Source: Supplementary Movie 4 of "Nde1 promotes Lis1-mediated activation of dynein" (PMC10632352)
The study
The authors mix purified proteins in vitro (no cells) and use single-molecule TIRF imaging to test how human Nde1 and Lis1 affect the assembly and movement of complexes of dynein, dynactin and the adaptor BicDR1 on microtubules.

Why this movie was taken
It compares normal Nde1 with point mutants. Wild-type human dynein, pig brain dynactin and mouse BicDR1 are imaged with ATP on microtubules fixed to the glass, with 50 nM Lis1. Six panels, left to right: no Nde1 (-Nde1), 10 nM wild-type Nde1 (WT), then 10 nM of each mutant: E118A/R129A and E118K/R129E (made to disrupt Lis1 binding), E47A and E47K (made to disrupt binding to the dynein intermediate chain). White spots are fluorescent BicDR1 (mNeonGreen according to the movie legend; the main text describes LD655 dye for a similar assay). Microtubules and the other proteins are unlabelled. The printed clock runs from 0 to 99.8 s over 500 frames, about 0.2 s apart. Scale bar 20 µm.

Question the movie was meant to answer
How does the number of BicDR1 spots moving along microtubules compare between no Nde1, wild-type Nde1 and each mutant?

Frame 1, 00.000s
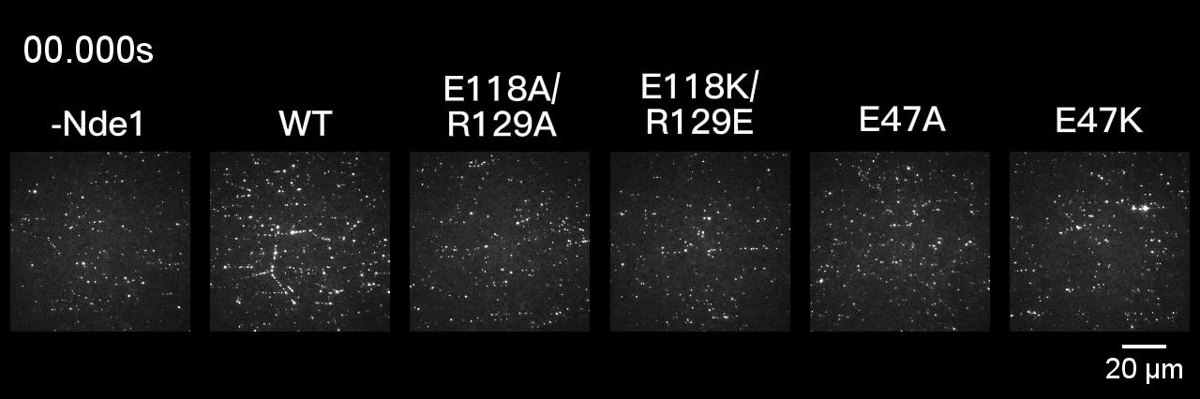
Cytoplasmic dynein on its own is a poor walker: other work shows that it folds into an autoinhibited "phi" form. It becomes a processive, minus-end-directed motor when dynactin and an adaptor, here BicDR1, join it, often with two dyneins per complex. Lis1 binds the motor domain and favours the open form that can assemble. Nde1 has a coiled coil that contacts both Lis1 and the dynein intermediate chain, so it could deliver Lis1 to dynein. The mutants test each grip separately: E118/R129 for Lis1, E47 for the intermediate chain. Since only BicDR1 is labelled, a spot running along a microtubule reports an assembled, active complex, whereas a stationary spot may be a stalled complex or BicDR1 stuck to the glass.

The reaction is already under way, with ATP and Lis1 present in every chamber. With wild-type Nde1, BicDR1 is more abundant and lines up in beaded rows that trace the unlabelled microtubules, some with a brighter spot at one end, possibly complexes piling up at a minus end. Without Nde1 and in the four mutants, BicDR1 is sparser and mostly scattered, though short rows appear and E47A looks fairly dense with dim spots. This fits more complex assembly with wild-type Nde1, but a single frame cannot show which spots are moving.

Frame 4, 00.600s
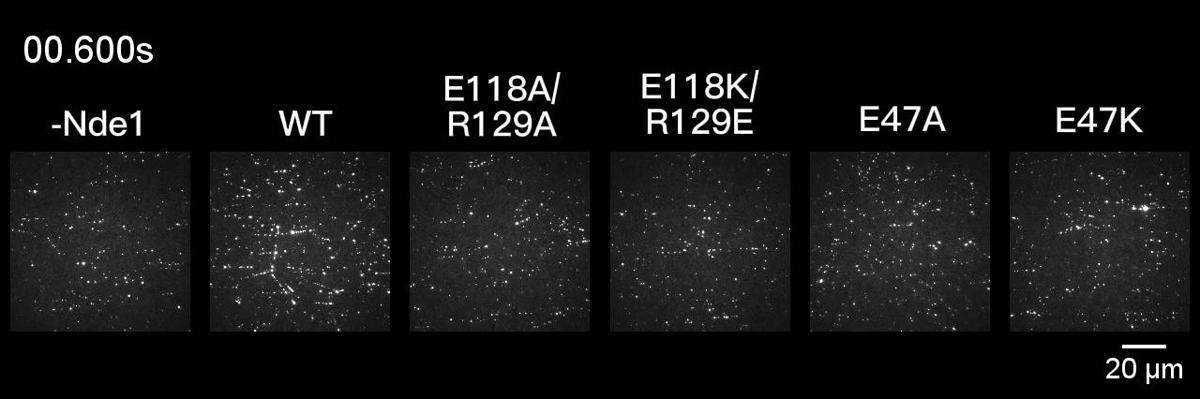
Most BicDR1 stays on its microtubule or on the glass over this 0.6 s, and the ranking of the chambers does not change: wild-type Nde1 still has the densest rows. In the E118A/R129A chamber, nearly every spot, including the short rows and the brightest spots, keeps its place, and the faint ones that come and go are within the flicker.

This does not mean the motors are idle. In other work, activated dynein-dynactin complexes with an adaptor such as BicDR1 walk at roughly 1 µm/s, so even a running complex would advance only about half a micrometre here, about one spot width or less at this scale. The beads along some wild-type rows are spaced slightly differently, which would fit complexes stepping, but the change is too small to assign a direction. The lack of visible turnover shows only that bound BicDR1 mostly stays attached for longer than 0.6 s. Separating runners from stuck or paused complexes will take several seconds.

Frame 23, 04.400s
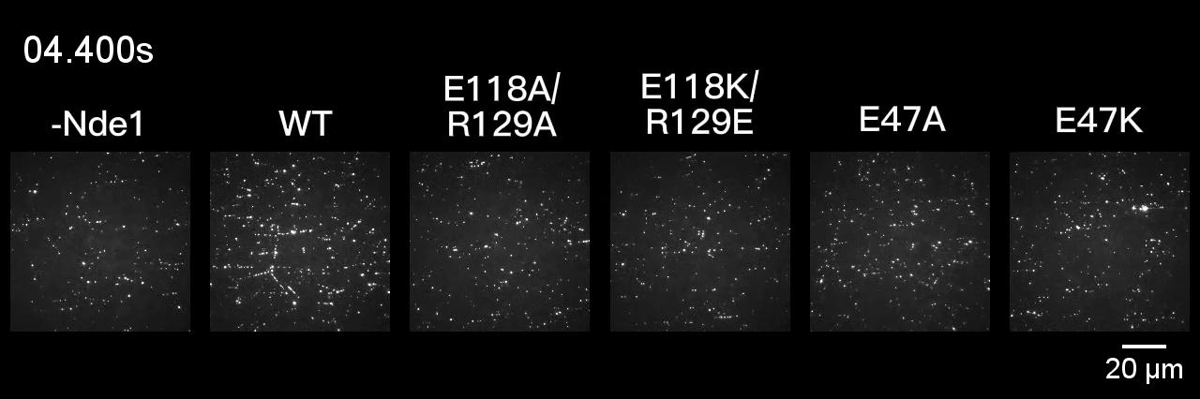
Dynein complexes can already be seen walking, and they do so without Nde1, so Lis1 alone is enough to allow some dynein-dynactin-BicDR1 assembly. In that chamber one BicDR1 spot covers about 5 µm along a slanting microtubule in the upper half, at close to 1 µm/s, passing neighbours that stay put; another moves about 3 µm at 0.7 µm/s. A smooth advance along a straight path is what a processive motor gives, whereas molecules that merely bind and release would not produce it. Most bright spots hold still, so they are probably paused complexes or BicDR1 stuck to the glass.

With wild-type Nde1, several complexes walk at once. On a row leading to a junction of tracks in the lower half, two follow one another toward the junction at about 0.9 µm/s. Crowding hides others.

The mutants also support movement: an E47A complex covers about 4 µm at 1 µm/s, and BicDR1 moves along a short oblique track near one edge with E118K/R129E. Breaking either Nde1 contact therefore does not stop dynein from walking.

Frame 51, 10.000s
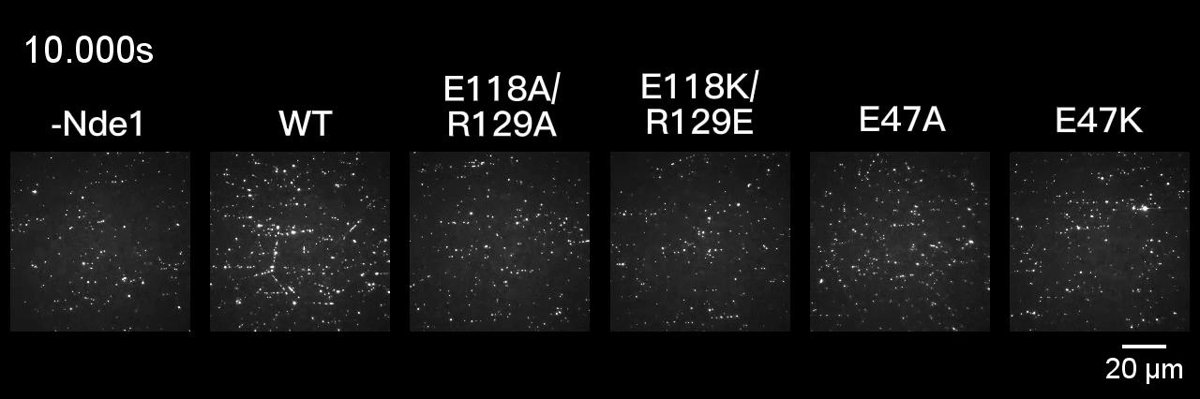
Processive runs continue in all chambers, and they differ in number more than in speed. Without Nde1, the complex on the slanting microtubule slows partway, passes two parked spots and has covered about 10 µm by 10 s, all in one direction. A second complex starts along a short row near the edge at 0.7 µm/s. Changes of pace within a run could reflect a brief obstacle, a neighbouring parked complex or a change in how many motors are engaged; BicDR1 alone cannot tell these apart.

With wild-type Nde1, two complexes each walk 8-9 µm at about 1 µm/s on separate microtubules, and several slower ones move along neighbouring rows, so traffic here is the heaviest. An oblique track near the side also fills by 10 s.

An E118A/R129A complex walks about 7 µm at 1 µm/s, and E47A carries a run at 0.65 µm/s. E118K/R129E holds about as little BicDR1 as the chamber without Nde1, while the other three mutants hold slightly more; all stay below wild type.

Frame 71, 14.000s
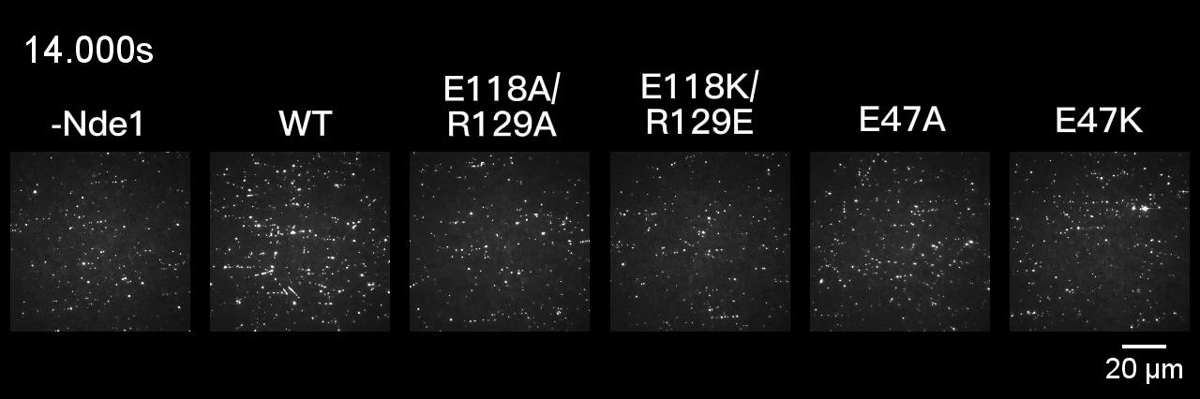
With wild-type Nde1, complexes leave a microtubule by walking off it. Along the steep beaded track above the junction, BicDR1 had been streaming away from the junction, and by 14 s the stream has thinned, taking about a third of the track's signal with it while its brighter parked spots remain. The lower oblique tracks keep their load, and on the longer one a complex walks away from the junction at 0.4 µm/s. Each microtubule therefore carries its own passing population.

Without Nde1, a short row near the edge shows the same process with single complexes: one reaches a fixed bright spot at the inner end by about 13 s, and a second has already set out along the same path. Since dynein walks toward minus ends, the fixed spot probably marks the minus end or a block near it.

With E118A/R129A, one complex runs at about 1 µm/s and a notably bright one lands and begins to move, perhaps carrying several BicDR1 molecules. E47A complexes move in the same direction along a long row. The cluster with E47K stays in place.

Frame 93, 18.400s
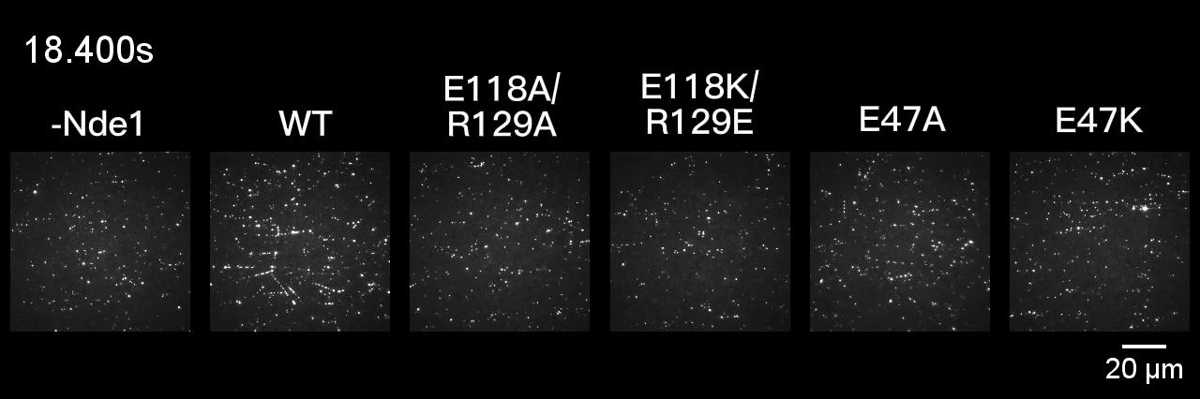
With wild-type Nde1, the lower tracks gain BicDR1 again, which supports continuing assembly and landing rather than a single early burst. The long oblique track and the one to its side both brighten modestly by 18.4 s, and on the latter a complex creeps at 0.3 µm/s toward the end where BicDR1 is already concentrated. Elsewhere in the chamber another walks 5 µm at 1 µm/s. The steep track above the junction stays thin, so replacement differs from one microtubule to the next.

Without Nde1, a third complex has entered the short edge row while the second nears the fixed spot at the inner end. Traffic supported by Lis1 alone is sparse, but it repeatedly uses the same microtubule in the same direction.

The bright E118A/R129A complex has walked about 3 µm. With E118K/R129E a complex covers about 3 µm at 0.75 µm/s, E47A complexes advance along their long row, and an E47K complex moves more slowly, at 0.4 µm/s. All four mutants thus still allow processive movement.

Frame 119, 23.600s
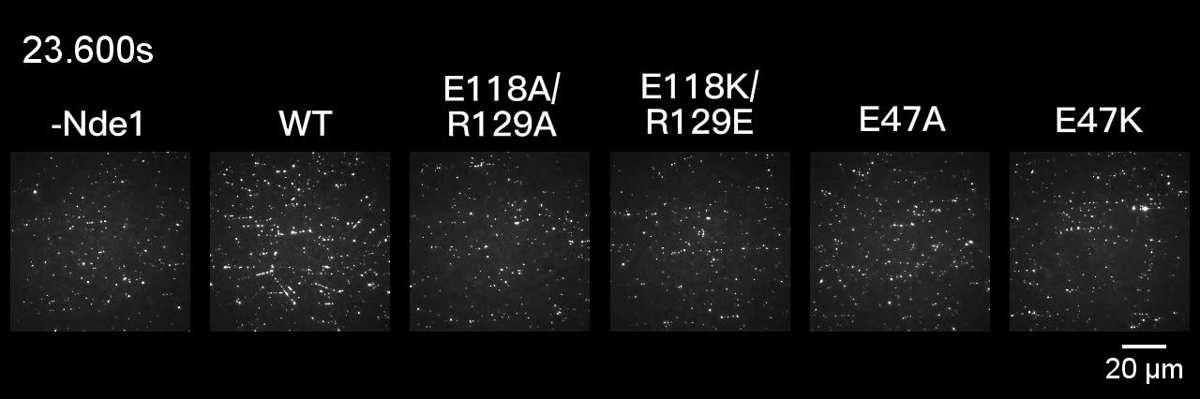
Without Nde1, the short edge row shows what Lis1 alone can support: three complexes in succession, between 3 and 23 s, each walk 4-5 µm at about 0.5 µm/s to the same fixed spot at the inner end. Repeated one-way runs are what a minus-end-directed motor should give, and the fixed spot is probably a minus end where complexes pause. Elsewhere in this chamber one complex walks at 0.6 µm/s while a brighter one starts to creep at about 0.25 µm/s. This range could reflect different numbers of engaged dyneins, drag from neighbours or partly inhibited complexes.

With wild-type Nde1, BicDR1 still occupies the most tracks, with fast and slow complexes sharing rows.

The mutants show the same behaviour at lower traffic. An E47K complex covers about 4-5 µm at 1 µm/s beside the stationary cluster; an E118A/R129A complex walks 5 µm around a curved track; a bright E118K/R129E complex creeps along a long row; and two E47A complexes follow each other along another.

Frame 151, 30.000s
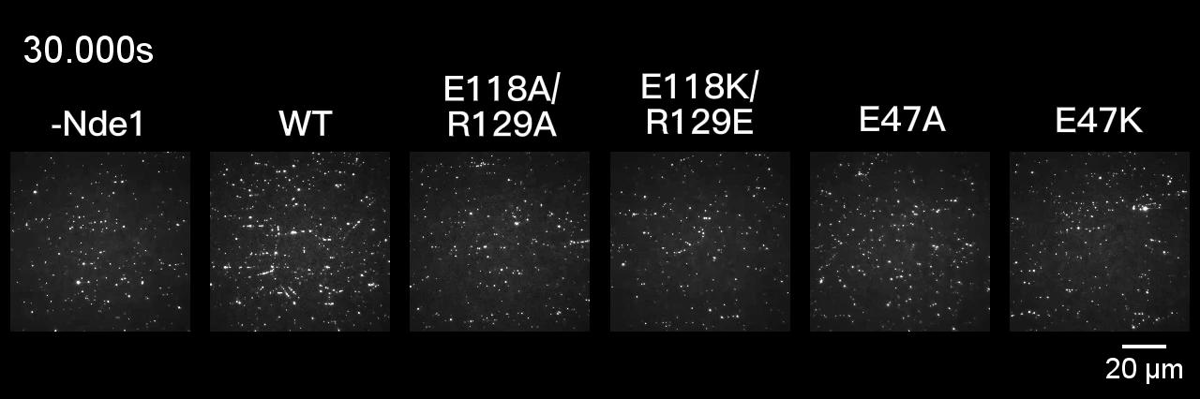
Without Nde1, parked complexes can be activated late, and once moving they are fast. One BicDR1 spot, still since the start, sets off at about 27 s and runs along its microtubule at about 1.5 µm/s. Two others start long runs on separate microtubules at 1.2-1.5 µm/s. So some stationary BicDR1 belongs to competent but paused complexes rather than protein stuck to the glass. In contrast, a very bright spot appears between one frame and the next at 27.6 s, beside an older fixed spot, and stays: probably an aggregate or a large complex landing from solution.

With wild-type Nde1, the upper stretch of the long oblique track thins while its lower end stays bright. Complexes on this track walk toward that end, so walking and accumulation explain at least part of the shift.

With E118A/R129A, the bright complex keeps walking and another runs at 1.4 µm/s; an E118K/R129E complex covers 6 µm at 1.5 µm/s; an E47K complex begins a long run at 1.3 µm/s. Complexes made despite either mutation can therefore be fully active.

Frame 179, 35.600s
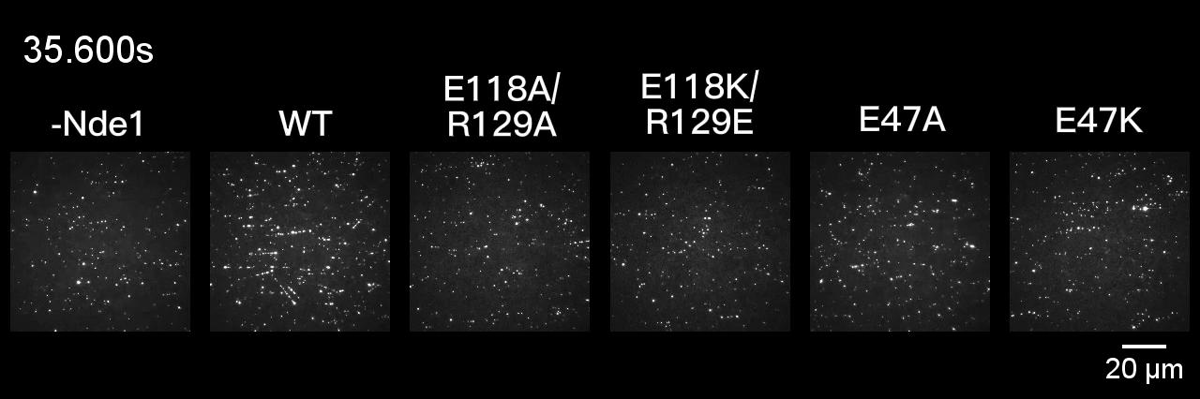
Long runs without Nde1 show that Lis1-primed complexes can be as processive as any here. The complex that left its parking place comes to the end of a 13 µm run by 35 s, another has covered about 16 µm, and a third walks 7 µm at 1.2 µm/s. On a row near the edge, a second parked complex sets off at about 31 s. Successive positions join into single smooth paths, so these are walking motors and not a series of landings. What is scarce in this chamber is the number of runs, not their length or speed.

With wild-type Nde1, more complexes move at once: two on the central row advance about 4-5 µm at 0.8-1.1 µm/s while the oblique tracks stay loaded.

An E47A complex crosses nearly 7 µm at 1.6 µm/s, the fastest seen so far. Two E47K complexes run at 0.9-1.3 µm/s on rows near the cluster, and E118K/R129E complexes walk at 0.8-0.9 µm/s. Breaking the contacts therefore does not visibly slow the complexes that do form.

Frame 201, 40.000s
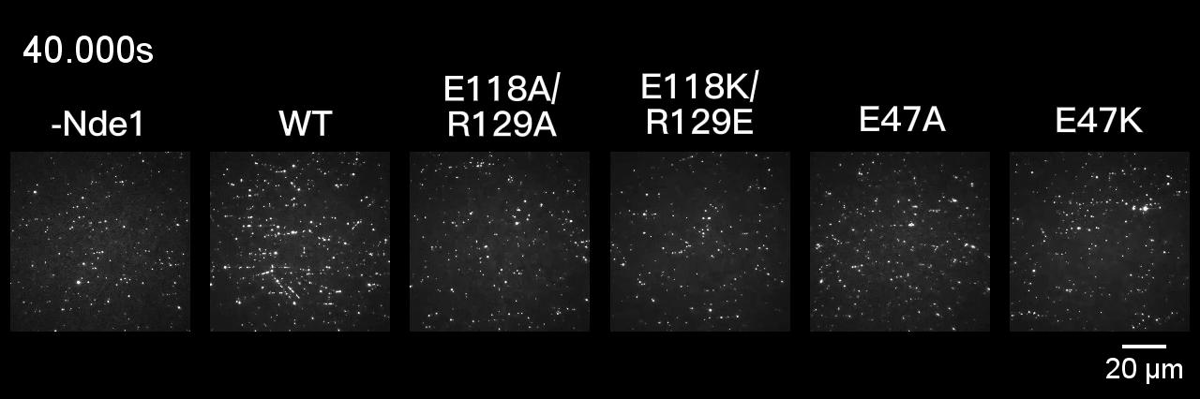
Traffic stays close to steady, with new runs replacing finished ones. Without Nde1, the longest run ends after about 19 µm at 1.5 µm/s, and another fast complex follows on the same microtubule in the same direction. Along the lower edge a complex has walked about 15 µm at 1.2 µm/s, passing a slow one on the way; on another track one creeps at 0.3 µm/s. Many other spots do not move, and one new spot lands at about 36.5 s and parks.

With wild-type Nde1, a complex on the side track of the lower half covers about 5 µm at 1 µm/s past a crowd of slower ones, and a row across that region stays loaded.

On one E118K/R129E row, a fast complex at 1.1 µm/s follows the slow, bright one, so speed is a property of the individual complex and not of the microtubule. E47A and E47K complexes start long runs at 1.2 and 0.75 µm/s. The mutant chambers still hold less BicDR1 than wild type.

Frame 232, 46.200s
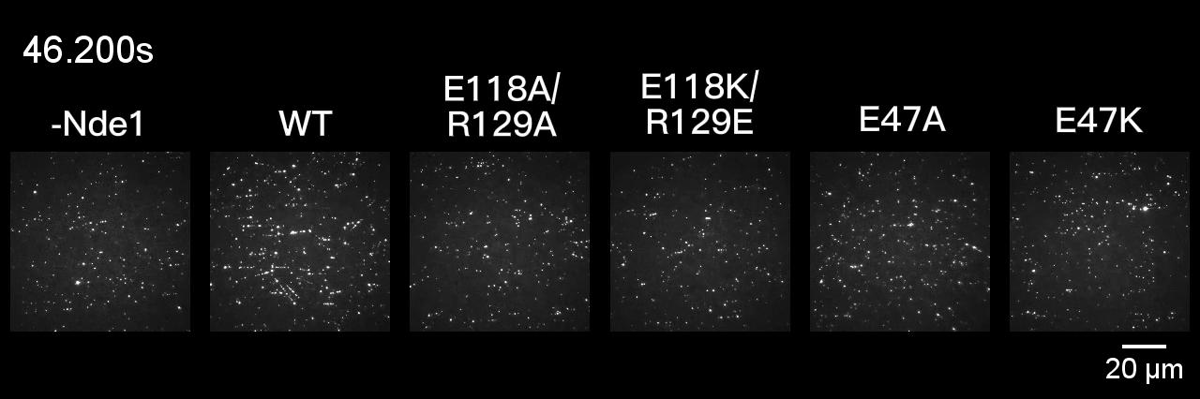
Complexes that reach the end of a track tend to stop there. Without Nde1, the complex on the lower edge track finishes an 18 µm run at about 42 s beside a stationary spot at the far end, and in the short row near the top an outer bead walks about 2 µm and joins a fixed bright neighbour by 41 s. This fits dynein halting at a microtubule minus end or behind another complex, although the unlabelled microtubules leave the exact place of the end unproven.

With wild-type Nde1, the runner on the side track has covered about 12 µm and approaches the bright end of its row, where BicDR1 is concentrated, and the long rows stay the most heavily loaded as beads on them move.

The E118K/R129E fast complex catches up with the slow, bright one near the end of their row. An E118A/R129A complex runs at 1.3 µm/s, an E47A complex starts along a clear track at 1 µm/s, and E47K begins its third run along the same short microtubule, again in the same direction as before.

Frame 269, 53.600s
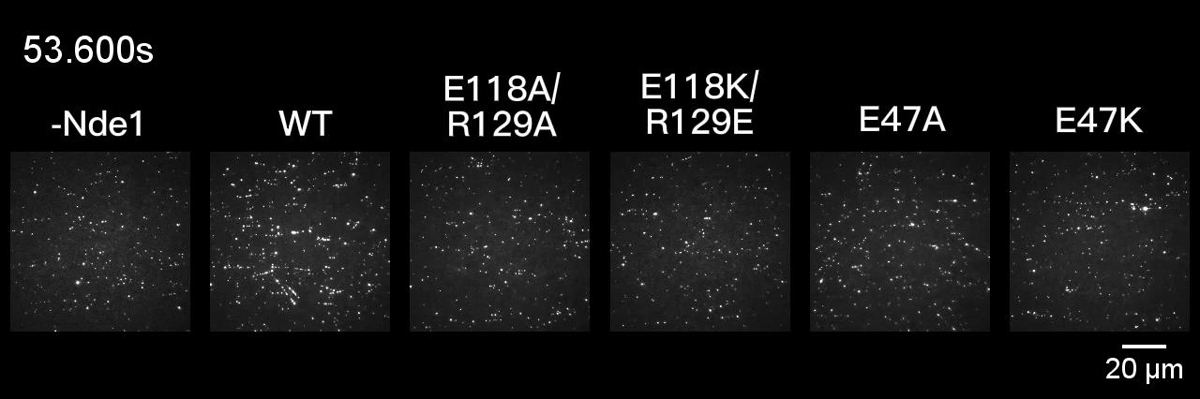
With wild-type Nde1, the load shifts between tracks while the chamber as a whole stays the fullest. The central row carries slightly less BicDR1 by 53.6 s, with one complex still crossing it at about 1 µm/s, while the lower oblique tracks reach a high point. On the long oblique track, complexes keep arriving from the junction end and slow toward the lower end, so loading there can rise whenever arrivals exceed departures.

In the E118K/R129E chamber the slow, bright complex finishes a 14 µm crossing and merges with the fixed spot at the end of its row by 50 s; that spot stays brighter afterwards. This is accumulation by walking, seen directly.

E47K's third runner on its short track reaches the same fixed end as its predecessors. An E47A complex completes about 14 µm at 1.15 µm/s, and E118A/R129A complexes advance at 0.6-0.8 µm/s. Without Nde1, one complex covers 4 µm at about 1.1 µm/s and others creep at 0.3 µm/s, while the brightest spots stay parked. Mutant traffic remains between these two chambers.

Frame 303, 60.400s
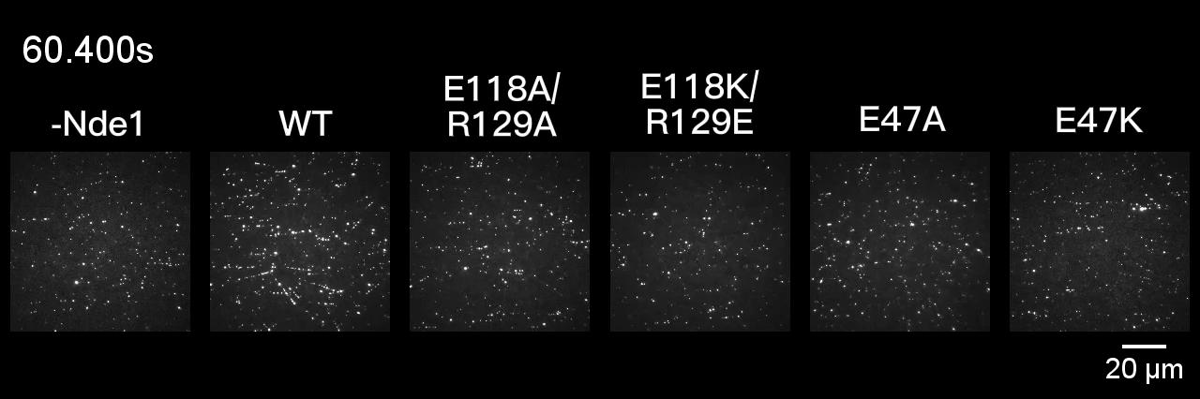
The bright E47K cluster begins to come apart by walking. Its brightest core, still since the start, starts at about 56 s to slide along the microtubule toward the other bright spot of the cluster, at roughly 0.3 µm/s, while a dimmer complex walks about 4-5 µm into the cluster from its far side. The core is therefore neither stuck to the glass nor dead protein; more likely it holds many complexes, at least some of which can pull. Its slow pace would fit crowded or opposing motors.

With wild-type Nde1, a new complex enters the left-hand track to the junction at 0.8 µm/s, and others walk 5 µm at 0.8-1.0 µm/s in the lower half. The shorter oblique track loses about a quarter of its load, so its peak was temporary.

Without Nde1, a complex has covered about 7 µm at 0.9 µm/s. One E47A complex walks 6 µm at 1 µm/s along a track used before in the same direction, and both Lis1-binding mutants carry runs at 0.7-1.1 µm/s.

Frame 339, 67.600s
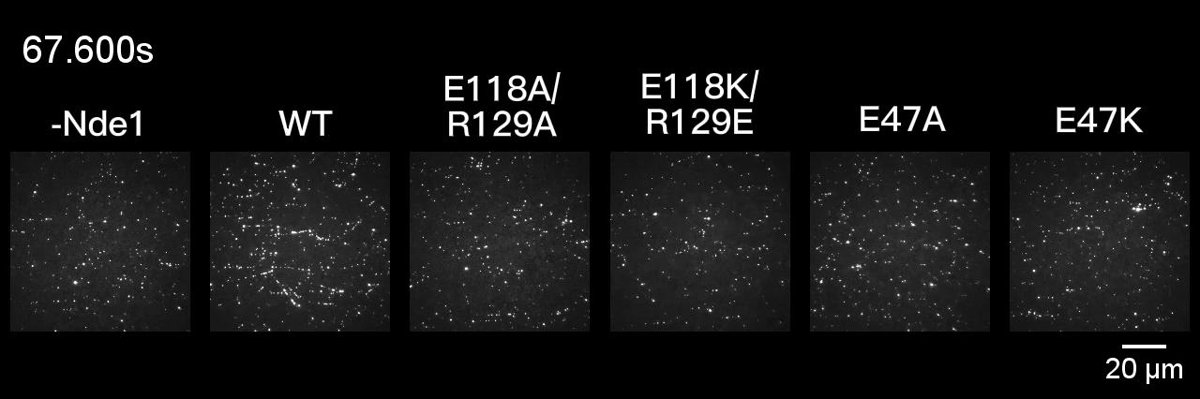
With wild-type Nde1, complexes deliver themselves to the ends of the lower tracks. On the left-hand track one has walked about 8 µm toward the junction at 0.8 µm/s, and a second starts behind it. On the long oblique track another moves away from the junction at 0.4 µm/s, so BicDR1 becomes most concentrated toward the lower end while the total on that track hardly changes. The signal there is redistributed by walking more than it is lost.

Without Nde1, two complexes run along the same lower edge track in the same direction, one at 1.5 µm/s and the next at 0.7 µm/s, while many central spots stay parked.

The E47K core continues to slide and has now moved about 3 µm, dragging the cluster into an elongated shape. An E47A complex covers nearly 10 µm at 1 µm/s along a track that earlier complexes took the same way. E118A/R129A and E118K/R129E complexes run at 0.7-1.1 µm/s. The mutants remain busier than the chamber without Nde1 but well below wild type.

